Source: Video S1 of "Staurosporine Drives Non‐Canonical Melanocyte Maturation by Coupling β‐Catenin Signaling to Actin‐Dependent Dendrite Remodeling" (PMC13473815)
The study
The authors treat normal human epidermal melanocytes, the pigment cells of the skin, with a low dose of staurosporine, a broad kinase inhibitor, or with its solvent DMSO, and examine survival, shape, movement and pigment production.

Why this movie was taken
According to its caption it is the DMSO control, to be compared with a matching film of cells in 300 nM staurosporine. The cells are HEMn-MP, primary melanocytes from moderately pigmented neonatal foreskin, growing in a dish at 37°C. Single panel, transmitted light in greyscale, with no fluorescent marker. The red clock gives hours and minutes and runs from 0h00m to 0h45m in the usable frames; the methods state one image every 15 min for 24 h, which may not match this clip. No treatment label or scale bar is printed, so the DMSO identity rests on the caption and file order alone.

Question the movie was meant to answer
How do the shape, the processes and the position of the melanocytes behave over time under this condition?

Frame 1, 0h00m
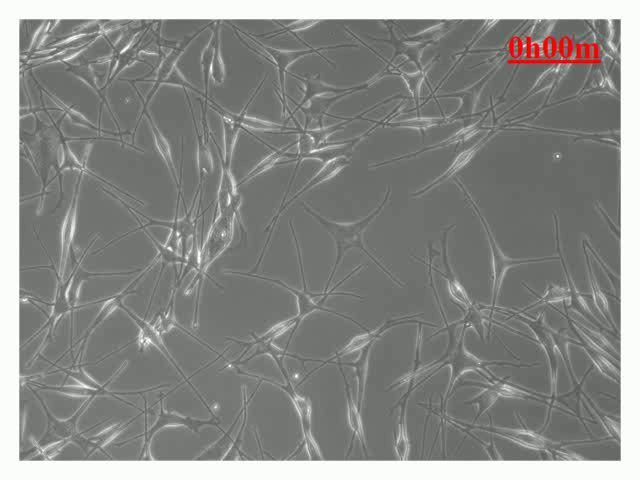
These are human epidermal melanocytes, neural crest-derived cells that make melanin in melanosomes. In skin they pass those organelles to keratinocytes through long dendrites; here there are no keratinocytes, so the processes end on the dish or on other melanocytes. In melanocytes generally, microtubules form the core of each dendrite and carry melanosomes along it, while actin drives tip extension and, with myosin, retraction. Kinases such as PKC and Rho-kinase tune that balance, which is why a broad kinase inhibitor like staurosporine could alter shape and movement. This film, by its caption, shows the solvent-only baseline.

At the start the melanocytes are attached and well polarized. Many are spindles with two opposed processes, their thick bodies flanked by bright phase halos; others, such as the isolated cell mid-field, lie flatter and send out three or four slender arms. Dendrites span several body lengths and cross neighbours in a loose network, leaving open substrate into which cells could extend. Very few cells look rounded, so the culture appears largely healthy. A bright, irregular clump beside one spindle in the close-up may be a dying cell or its remains. Pigment cannot be judged from this contrast, and one frame cannot reveal motility.

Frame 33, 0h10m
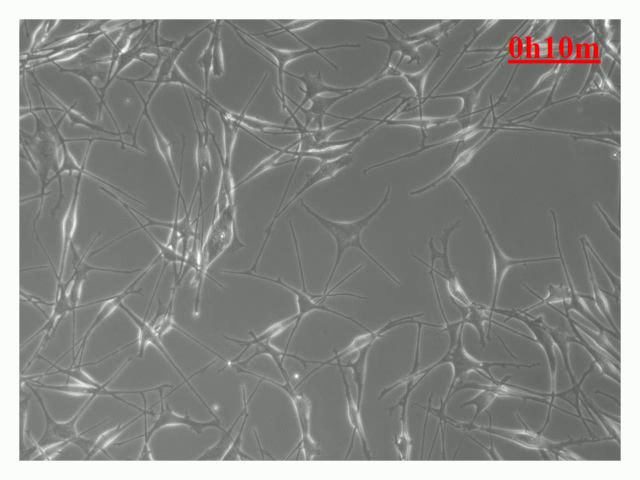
The melanocytes are remodelling their edges and dendrite tips while their bodies stay nearly in place, so motility in this interval is mostly local. In the left-hand cluster, one slender process shortens slightly and ends in a bright, rounded tip, and a shorter neighbour also draws back. This probably reflects actomyosin pulling on tips whose adhesions have loosened. On the right, a slender neighbouring process extends its side branch to the process rising from a bright-bodied cell, so the two together look like a fork; overlap alone cannot show that they adhere. The rising process also gains a thin, ragged tip, as expected if actin assembles unevenly at its end.

A spindle above the isolated star-shaped cell loses much of its phase halo and shows a broader, granular body, so it has probably flattened onto the dish. The star-shaped cell keeps its arms almost unchanged, consistent with long dendrites being stabilized by microtubules.

The bright clump I suggested might be dying dims and resolves into short processes, which fits a folded, ruffling live cell spreading out better than death.

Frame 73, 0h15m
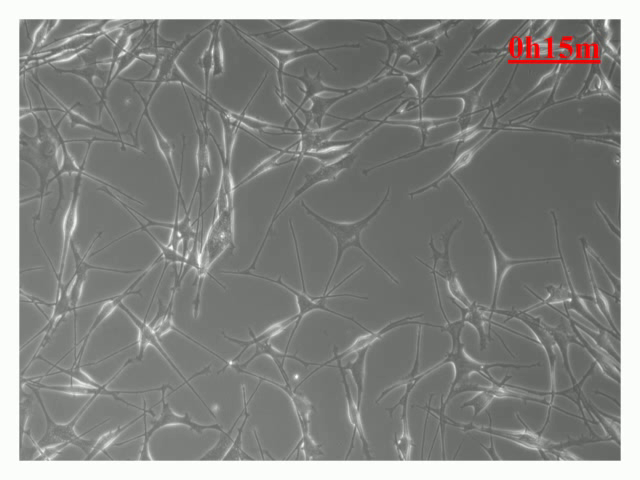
The melanocytes keep reshaping their dendrite ends, and the same ends can switch state within minutes while most cell bodies hold their ground. In the left-hand cluster, the process that had drawn back stops shortening, and its bright, rounded tip becomes thin and dark, with a dark swelling behind it. It has probably flattened and re-attached, so that retraction looks more like a pause in probing than the start of withdrawal.

On the right, the two bridged processes fill in with a broader, ragged sheet, as expected if branched actin is widening their margins. The spindle above them develops a small foot at the end of its lower process and a short spur along the shaft, probably new adhesion sites or early side branches.

The granular cell above the isolated star-shaped cell keeps its broad, flat form. A bright strip along its upper margin strengthens, so it shows no further overall loss of halo in this interval. The star-shaped cell and the three-armed cell on the right barely change, so these long arms remain steadier than active tips.

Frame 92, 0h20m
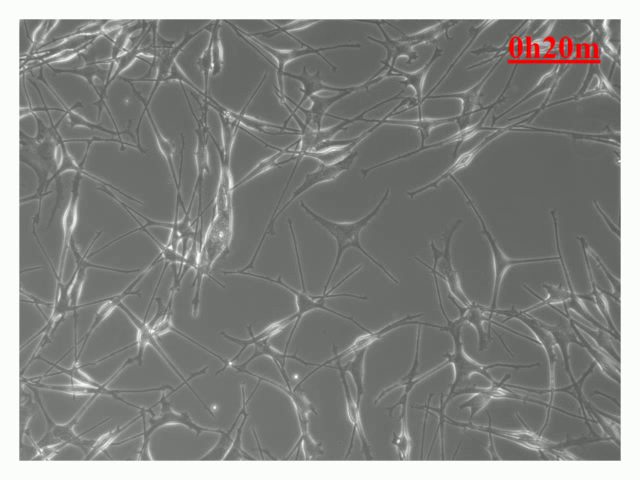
The melanocytes trade spreading against withdrawal cell by cell: some edges pull in while another body flattens. In the left-hand cluster, a large granular cell loses the pointed corner at its lower side and becomes narrower, with brighter margins. It has probably drawn in a weakly attached edge by actomyosin tension and thickened slightly.

The bright-bodied cell on the right does the opposite. About a quarter of its bright halo area disappears while its granular contents reach into the process above, so it is probably spreading onto the dish. The granular spindle above the star-shaped cell stays broad and flat, so its earlier flattening has lasted.

Below the left-hand cluster, a short process beside the crossing cell bodies broadens into a curved, dark sheet, consistent with actin-driven protrusion. Nearby, a long process that already lay across one arm of the crossing cells shortens slightly, with a foot-like tip still beyond the crossing; this overlap is not a new contact.

The star-shaped and three-armed cells keep nearly the same reach, so edge turnover still produces little net movement of cell bodies.

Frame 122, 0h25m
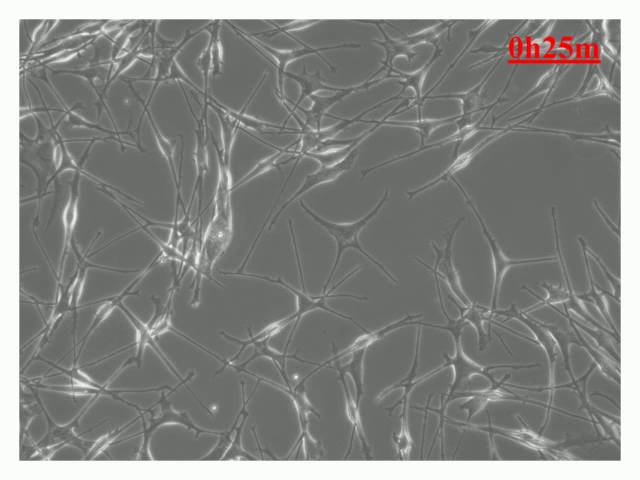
The melanocytes are again swapping retraction for protrusion, and neighbouring processes do so independently, which suggests that each tip is regulated locally. In the left-hand cluster, the process that had re-attached shortens once more and ends in a bright, rounded tip. Its adhesions probably failed under actomyosin tension, so the earlier recovery was only a pause. The large granular cell beside it keeps narrowing and draws in a remaining spur.

The foot-tipped process lying across an arm of the crossing cells pulls back almost to that arm, continuing its withdrawal. Beyond the crossing, the outer stretch of the arm itself loses its halo and thins to a thread, while its end stays dark and in place. The arm is probably stretched or emptying between the body and an adherent tip.

Above the star-shaped cell, the granular spindle's lower process becomes distinct because a long process that overlapped it shifts away; its reach hardly changes. The bright-bodied cell on the right flattens further.

The star-shaped cell keeps its shape, but the three-armed cell's side arm withdraws slightly from the neighbouring process it had touched, so even long arms are not fixed.

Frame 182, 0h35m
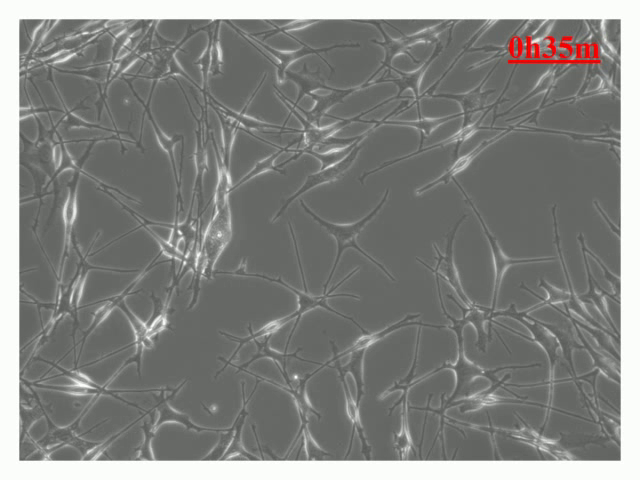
The melanocytes withdraw whole dendrites as well as trimming tips. The crossing cell bodies in the left-hand cluster lose the long, straight arms that joined them across the open substrate, and a bright, rounded bulge now sits on the body near where they emerged. The arm that had thinned leaves a short dark sliver at its former end, so its tip probably stayed stuck while the thread broke and the rest recoiled. The other had met a neighbour's process, which now ends in a short, dark foot near their junction; ownership of that lost arm is uncertain.

A third long process, reaching down from the upper network left of the star-shaped cell, also disappears. It had ended on a long arm of a multi-armed cell below the star-shaped cell, and a ragged spur stands there now, probably its remaining foot. The arm beneath survives, and its tip reaches the left-hand cluster.

The bright-bodied spindle on the right pulls in its lower arm to a bright tip, and the granular cell beneath narrows. Most bodies hold position.

The image at 0h30m repeats the one at 0h25m, so these changes were caught in a single step. Their speed is unknown, and the larger total change need not mean that retraction accelerated.

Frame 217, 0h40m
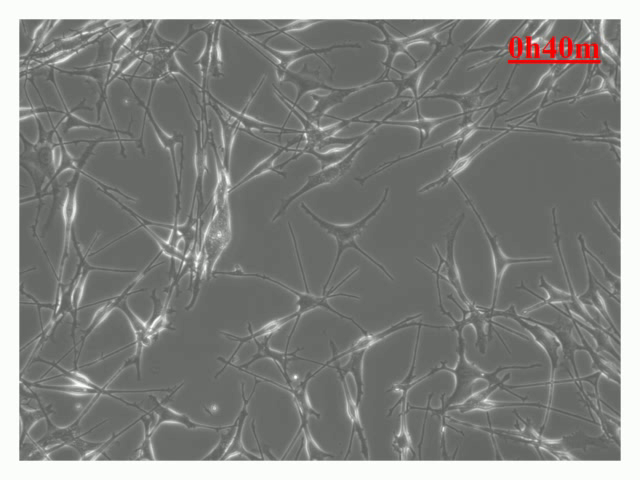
The melanocytes continue mostly local turnover, withdrawing some tips while recently retracted ones settle back onto the dish. In the dense right-hand network, a small cell's arm that had overlapped a neighbour's foot pulls back to a bright, rounded tip, leaving a gap. Any contact there was probably too weak to resist actomyosin tension. Below it, another cell loses a blunt, bright process and keeps thin, dark branches at that spot, while a nearby ragged sheet narrows.

The bright-bodied spindle above does the reverse: the lower arm that had ended in a bright tip now tapers to a thin, dark point. It has probably flattened and re-adhered, so that withdrawal paused.

The long arm reaching the left-hand cluster from the central multi-armed cell persists, while the ragged spur on it collapses to a low bump. Because the spur stands where the vanished process had ended, it is probably that process's leftover foot being drawn in, not an ordinary side branch of the arm.

The star-shaped cell keeps its overall form, but its right margin is notched and ragged. The three-armed cell's side arm shortens a little more, and cell bodies barely move.

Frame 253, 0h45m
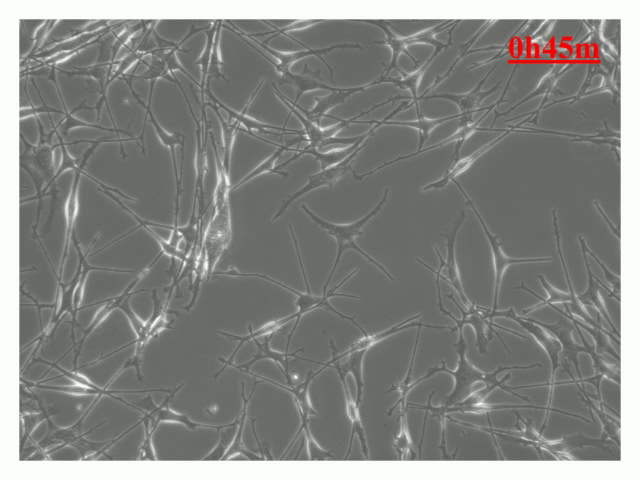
The melanocytes are absorbing surface bulges while other tips keep adjusting, so membrane and cytoplasm from withdrawn processes are probably being redistributed. In the left-hand cluster, the bright, rounded lobe at the lower edge of the cells facing the open substrate shrinks into a smoother margin. Only short, dark protrusions appear along that side and no long arm regrows, so recovery lags behind the retraction itself.

On the arm reaching this cluster from the central multi-armed cell, the bump left by the collapsed spur lies closer to the cluster, toward the arm's tip. The junction with the lost process was moving the same way before the loss. The remnant is therefore being carried outward, away from the arm's own cell body, which argues against simple retrograde flow; what moves it is unknown.

The bright-bodied spindle on the right shortens its lower arm slightly and thickens it, so the re-adhesion I suggested did not fully hold the tip. The star-shaped and three-armed cells keep their form. Over 45 minutes on the clock, most bodies shift by only about a tenth of their length, although a spindle at the left glides about a third along its own processes: active dendrites, little migration.

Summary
Melanocytes hold their shape by balancing actin-driven tip extension, adhesion and actomyosin retraction; in melanocytes generally, microtubules support the long dendrites. Here the cells began as spindles and multi-armed forms with mostly smooth processes (0h00m). A spindle above the star-shaped cell flattened by 0h10m and stayed flat, and a bright-bodied cell on the right spread progressively from about 0h15m. Tips gained feet and spurs, and edges withdrew while neighbours advanced. Between the 0h25m and 0h35m images three long arms disappeared: two spanning open substrate at the crossing cells, and one from the upper network. One had thinned to a thread beforehand and left a sliver where its tip had been; another left a spur on the arm it had met. By 0h45m the bulge on the crossing cells had been largely absorbed, without a long replacement arm.

The star-shaped and three-armed cells kept their form, but each shortened one arm by roughly a sixth, so "steady" in my notes is only approximate. Actin, myosin, microtubules and adhesions are inferred, because nothing was labelled.

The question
Partly answered. The melanocytes remain mostly elongated or dendritic, remodel their processes continually and move their bodies little. The 0h00m and 0h15m frames show the early change at edges and tips; 0h25m and 0h35m show whole-arm loss; 0h00m and 0h45m show the limited body displacement, about a tenth of a body length for most cells followed. I saw no clear division or death.

Forty-five minutes cannot establish longer-term migration, survival or pigmentation. Rates are uncertain: the clip holds only nine distinct images, the 0h30m one repeating 0h25m, and its 5-minute clock does not match the stated 15-minute sampling. In the matching staurosporine film, over the same clock, processes look finer and more branched and bodies more compact. Those cells were already more branched in its first frame and the fields differ, so this is suggestive only. DMSO identity still rests on caption and file order.

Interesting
1. Three long arms vanish between 0h25m and 0h35m while others persist, and remnants lie where at least two of them ended. Some arms may break behind a tip that stays attached. Loss is clear, breakage likely for the thinned arm, the cause a guess. Image tubulin, a membrane marker and paxillin live at seconds-scale intervals, to see whether thinning and microtubule loss come before the break.

2. Tips alternate between bright, rounded and thin, dark forms, and neighbours act independently. This could reflect local cycles of detachment and re-adhesion. Moderately sure of the switching, less of the mechanism, since height affects brightness. Combine TIRF imaging of adhesions with a RhoA activity sensor, and test Rho-kinase inhibition.

3. Processes become more ragged and spurred from about 0h15m through 0h45m, even without drug. A fixed particle stays about equally sharp, so a large focus drift is unlikely. The culture may be responding to recent handling, solvent addition or temperature change; the paper's longer DMSO tracking film also changes most in its first hour. Low to moderate confidence. Film before and after DMSO or a mock medium change, with autofocus and an equilibrated, undisturbed control.

